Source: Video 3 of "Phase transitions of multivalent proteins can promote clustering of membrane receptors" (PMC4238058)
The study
The authors rebuild part of an actin-regulating signalling pathway from purified proteins, without cells. The phosphorylated cytoplasmic tail of the adhesion receptor Nephrin (p-Nephrin, three phosphotyrosines) is attached by a His tag to a flat supported lipid bilayer on glass. Its partners Nck and N-WASP are added in the solution above, and the authors test how binding-site number and affinity affect p-Nephrin organisation on the membrane.

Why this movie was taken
It is a competition test. Clusters were made beforehand with p-Nephrin, 1 µM (SH3)3 (an engineered Nck with three identical SH3 domains plus the SH2 domain) and 500 nM N-WASP. Then 10 µM of a TIR peptide with one phosphotyrosine and no His tag was added in solution; this motif binds the Nck SH2 domain more tightly than the Nephrin motif does. Green is most likely Alexa488-labelled p-Nephrin (the caption does not name the label); brighter means more p-Nephrin. Single panel, one frame every 30 s, 38 frames (about 18.5 min). No clock or scale bar; the exact moment of addition relative to the first frame is not stated.

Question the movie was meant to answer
Does adding the single-site peptide affect the distribution of p-Nephrin on the membrane, and if so, how and when?

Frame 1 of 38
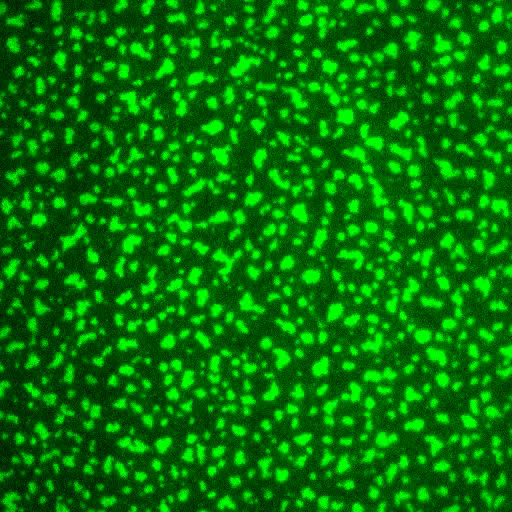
The p-Nephrin tails are gathered into hundreds of micro-clusters across the bilayer, the state expected when a multivalent network holds them together. Each tail is anchored to a lipid by its His tag and can diffuse in the plane. Its three phosphotyrosines can each bind the SH2 domain of an (SH3)3 molecule, whose three SH3 domains grip the several proline-rich motifs of N-WASP. Because every partner can bind more than one other, they crosslink into a two-dimensional network, and p-Nephrin separates into dense patches and a dilute surround. The surround here is dim but not empty, so some p-Nephrin remains outside the clusters, probably exchanging with them. Many patches are elongated, bent or lobed rather than round, which suggests neighbours that touched and fused without fully relaxing, though one frame cannot prove it.

The TIR peptide tests whether the network depends on reversible SH2–phosphotyrosine bonds. With one phosphotyrosine, it can occupy an SH2 domain but link nothing, and it has no membrane anchor. If it wins, (SH3)3 and N-WASP should let go of p-Nephrin, which should spread over the bilayer rather than leave it. No dissolution is evident yet: the peptide may be absent, newly added or only beginning to act.

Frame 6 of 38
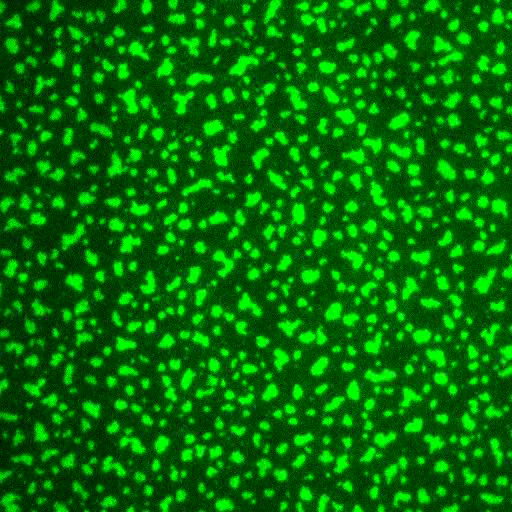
The p-Nephrin network is still intact after 2.5 minutes, and it is still rearranging. Most clusters can be recognised in nearly the same places and are about as bright as before, while the surround has not filled with p-Nephrin; it even dims slightly, through bleaching or because clusters are still taking up p-Nephrin. If the peptide is already present, it has not yet freed enough SH2 domains to break the crosslinks.

Clusters both join and come apart. A branched patch near the centre links to a small neighbour at 1.5 minutes and is separate from it again by 2.5 minutes, while its lower lobe is drawn in and leaves a bent body. A larger cluster further up sheds a side lobe at about 1 minute and takes it back at 2 minutes. So the irregular shapes can come from brief contacts and fission as well as from fusion followed by slow relaxation, and a single split is no sign of dissolution. Bonds inside the clusters must break and re-form, probably allowing p-Nephrin to move while many other links hold the patch together. That same turnover should give a competitor its opening, because an SH2 domain that briefly lets go of p-Nephrin could be captured by TIR peptide.

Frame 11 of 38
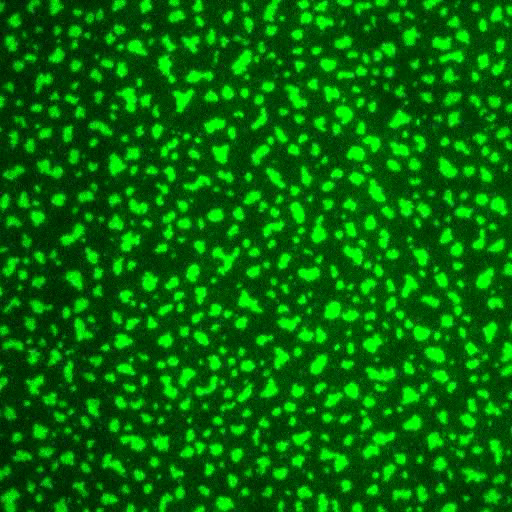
The p-Nephrin network still holds at 5 minutes, its clusters exchanging material by joining, parting and relaxing rather than dissolving. Separate neighbours join: small patches beside the bent cluster near the centre attach to it and give it a new arm, and lower down several patches link into a curved chain. Others, such as a pair of small touching patches right of centre, drift apart again. Other clusters fill their notches, so a three-armed patch becomes a solid triangle and some lobed ones become nearly oval. The number of clusters falls by roughly 7% from the first frame, which fits slow coarsening. Contact takes less than a minute or so, but rounding takes minutes, as expected if p-Nephrin must repeatedly unbind and rebind to move through the network.

The surround has not brightened but dimmed by about a tenth since the start, so there is no sign of p-Nephrin release, although near-saturated clusters could hide a small loss. In other work, individual SH2–phosphotyrosine bonds can turn over within a fraction of a second, as in the kinase ZAP70 (PMC8892339). Effective competitor at the bilayer should therefore act soon, so the peptide probably has not been added or has not yet reached the membrane in sufficient amount. Slow loss from a network with many links per molecule remains possible.

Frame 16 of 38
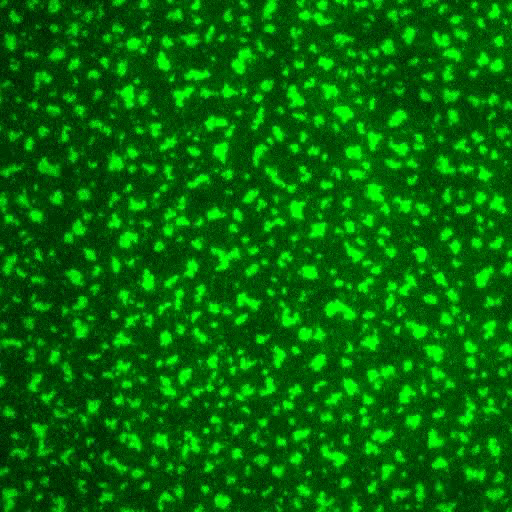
The p-Nephrin network now seems to be starting to come apart, and the change is accelerating. Through about 6 minutes, clusters kept joining, parting and reshaping as before. From about 6.5 minutes the surround begins to brighten very slightly while clusters shrink, and in the last 30 seconds the trend becomes obvious: many clusters shrink and become ragged, small ones fade about twice as often as before, and the long lobed patch in the lower right breaks into lumps. Because the surround gains as the clusters lose, p-Nephrin is probably escaping into the dilute phase while remaining on the membrane. A focus shift could mimic some of this, and single splits also happened earlier; the simultaneous loss in clusters and gain between them across the whole field is what is new.

This onset supports the earlier view that effective peptide was not yet at the bilayer. TIR peptide is probably now building up and capturing SH2 domains as they let go of p-Nephrin, preventing those links from re-forming. Edges and small clusters would suffer first, because molecules there have fewer neighbours holding them. The network still has cohesion: large cores persist, and one large cluster is touching and bridged to its neighbour.

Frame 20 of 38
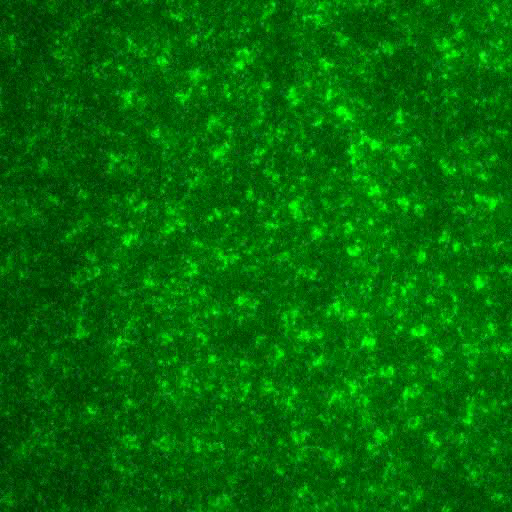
The p-Nephrin network is now dissolving across the whole bilayer, confirming that the change at 7.5 minutes was real. Over two minutes, most small clusters fade away and large ones break into ragged, grainy remnants, while the surround brightens. p-Nephrin is therefore mostly spreading over the membrane rather than leaving it, as expected if its His tag still holds. Defocus cannot explain this, since fine specks remain visible where whole patches stood.

Clusters come apart in place: a branched one near the centre keeps its outline as it dims. Large patches also become mottled inside, so loss is not confined to edges, as I had stressed. The small TIR peptide can probably enter the network and capture SH2 domains throughout it. Dissolution still takes minutes, perhaps because each molecule must lose several links before escaping, or because peptide is still mixing in. Larger clusters last longest, probably because they hold more p-Nephrin to lose.

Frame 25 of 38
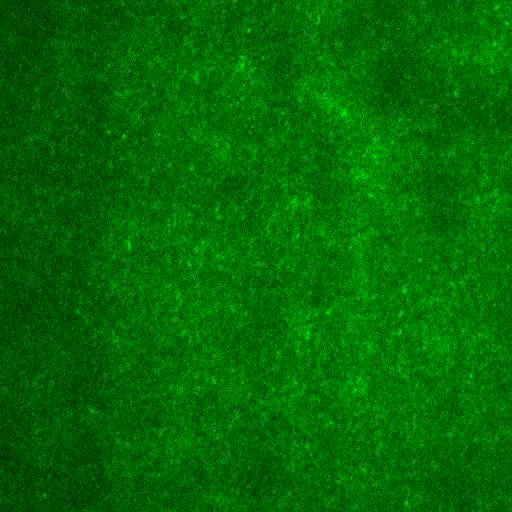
The p-Nephrin network has now lost its dense phase, and the receptor tails are spread almost evenly over the bilayer. The remnants fade in place, so that by 11 minutes the contrast of the large cluster sites has fallen to about a tenth of its starting value, with the last faint ones lying where the brighter pieces had been. A weaker trace, about a twentieth, is still fading at 12 minutes. The main collapse therefore took about 4 to 4.5 minutes from its first sign. The signal between former clusters is now up to half as bright again as the dim surround just before onset, while the total over the field has barely fallen, which supports dispersal with the His tag holding. Bleaching would dim the patches without filling the gaps.

With ten TIR peptides per (SH3)3, most SH2 domains are probably occupied, leaving too few links to span the network. In independent work, a single-site TIR peptide that binds the Nck SH2 domain tightly made Nck/N-WASP droplets in solution disappear, whereas two other TIR phosphopeptides at the same concentration did not (PMC10755736). The peptide does not compete for the SH3–N-WASP bonds, so those can persist, but they no longer tie p-Nephrin molecules together. Small complexes below the resolution limit may remain. The broad unevenness is probably mostly illumination or bilayer variation.

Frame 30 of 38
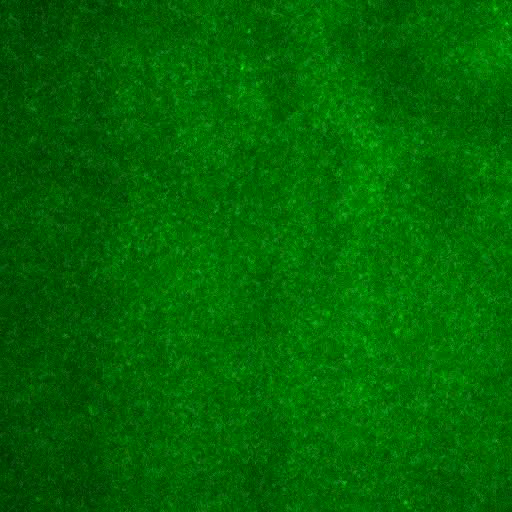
The p-Nephrin tails stay dispersed through 14.5 minutes, and no clusters re-form, so the bilayer appears to be settling into a new steady state. The last traces of structure are still fading: a short streak toward the upper right and spots near the centre, both lying where clusters once stood, disappear within about a minute or so, leaving the p-Nephrin signal smoother. The fine grain still carries a weak imprint of the old cluster map, so a small part of the network, or of the sites that held it, outlasts the visible collapse by minutes. The broad shading that stays in place still fits illumination or bilayer variation. The few specks that persist mostly sit at former cluster sites, so they could be surviving assemblies or protein stuck at spots where clusters had also been pinned.

The p-Nephrin signal between former clusters drops little, by about 2%, which again argues against large-scale loss from the membrane. TIR peptide and p-Nephrin are probably still exchanging on SH2 domains, but with the peptide in excess, too few p-Nephrin links exist at any moment to rebuild a network.

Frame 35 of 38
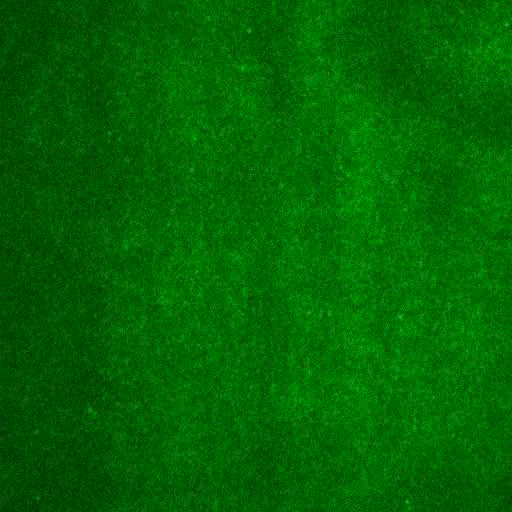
The p-Nephrin tails remain dispersed through 17 minutes, with no clusters returning, so the system has now held its dispersed state for about six minutes after the dense phase disappeared. The fine grain in the signal changes from frame to frame and grows weaker rather than into patches, as expected for mobile molecules plus camera noise and the decay of the last remnants. The broad shading keeps its place. A few specks, such as one just right of centre, flicker but stay put; most lie on former cluster sites, so they may be protein stuck at defects that also held clusters, or small leftovers of the network.

Continued exchange on SH2 domains probably lets some p-Nephrin links form, but excess TIR peptide keeps them too few to nucleate a cluster. The p-Nephrin signal shows no marked loss, so the tails still appear anchored. Time and illumination alone are unlikely to dissolve clusters: in a companion movie of undisturbed Nck/N-WASP clusters, made with different proteins but imaged at the same interval, clusters persist for over 23 minutes. One caution is that this movie has no mock addition, so it cannot by itself exclude dilution of (SH3)3 and N-WASP, and washing out the peptide would be needed to test reversibility.

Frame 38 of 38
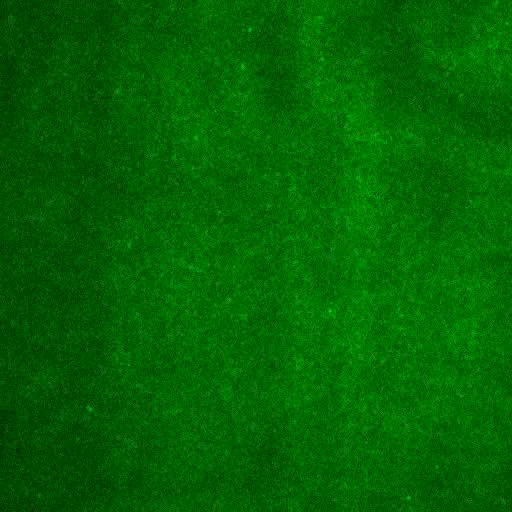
The p-Nephrin tails end the movie as they have been since about 11 to 12 minutes, spread over the bilayer with no clusters re-forming through 18.5 minutes. A few specks hold their positions, mostly on former cluster sites. One to the right of centre fades into the background while another nearby brightens, so some may be brief small assemblies or noise; neither grows.

Taken together, p-Nephrin moves from a network that joins, parts and reshapes for about 6 minutes to an almost even distribution within roughly 4 to 4.5 minutes of the first sign of release. The start builds up over about a minute and then accelerates, which probably marks arrival and mixing of TIR peptide, though its addition time is not given. The simplest reading is that peptide holds most SH2 domains, so (SH3)3 and N-WASP can still bind each other but no longer crosslink enough p-Nephrin. The sustained signal where the surround was once dim indicates that most tails remain anchored. Clustering therefore appears to need continually renewed SH2–phosphotyrosine links, subject to the missing mock-addition control.

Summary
P-Nephrin tails, anchored to lipid by their His tags, are crosslinked when their phosphotyrosines bind (SH3)3 SH2 domains, whose SH3 domains in turn bind N-WASP. From 0 to about 6 minutes, this network holds p-Nephrin in hundreds of dense clusters within a dilute surround. Neighbouring clusters join, sometimes part again, and slowly become more compact, so the network is cohesive but able to rearrange. From about 6.5 minutes the surround begins to brighten as clusters shrink; by 7.5 minutes the change is plain and clusters are ragged. By 9.5 minutes they are mottled remnants, and p-Nephrin has brightened the surround. By about 11 minutes cluster contrast is down to about a tenth, and p-Nephrin then stays nearly uniform to 18.5 minutes, apart from fading traces and a few specks. TIR peptide probably captures SH2 domains as they release p-Nephrin, without providing a new crosslink. SH3–N-WASP bonds could survive, but would no longer join enough p-Nephrin molecules. The signal between former clusters rises by up to half while the field total barely falls, which indicates dispersal along the membrane, with most tails probably still anchored; saturated cluster centres could hide some loss.

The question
Yes: p-Nephrin goes from clustered to almost evenly spread, and does not re-cluster. Frames 1–11 show persistent clusters, frames 14–16 (6.5–7.5 minutes) the onset, frame 20 (9.5 minutes) advanced dissolution, and frames 25–38 the dispersed state. Most of the dissolution takes about 4 to 4.5 minutes from its first sign.

The movie answers clearly whether and how the distribution changes, but only partly when and why. The addition time is not given, so the delay after addition is unknown. SH2 competition fits the known binding preference, and in independent work a tight-binding single-site TIR peptide dispersed Nck/N-WASP droplets while two other TIR peptides did not (PMC10755736), but this movie does not show binding directly. Undisturbed Nck/N-WASP clusters in a companion movie persist for over 23 minutes, so time and imaging alone are unlikely causes. Without a mock addition, dilution of (SH3)3 and N-WASP cannot be excluded here.

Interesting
1. Clusters touch and bridge within about a minute but keep bent or lobed shapes for minutes, and some bridges break again before any dissolution. The network may be a viscous or viscoelastic fluid, or the bilayer may pin its edges. The slow relaxation and reversible contacts are clear; their cause is uncertain. Photobleaching part of a cluster, and timing fusion and fission at different SH3 valencies, would separate these.

2. Clusters break up in place: the interiors of large ones lose p-Nephrin nearly in step with their edges, and larger clusters last longer. Peptide may act throughout the network, and densely linked regions may outlast sparse ones. I am moderately sure of the pattern, less of the cause. Faster imaging with labelled peptide, (SH3)3 and N-WASP would show what leaves first and where.

3. A weak imprint of the old cluster map survives dispersal, and most of the late specks lie on former cluster sites, far more than chance placement would give. They could be small surviving assemblies, or protein stuck at bilayer defects that had also pinned clusters; the overlap is clear, the cause is not. Single-molecule tracking with a lipid dye, followed by peptide washout, would test whether they are mobile and whether they seed new clusters.

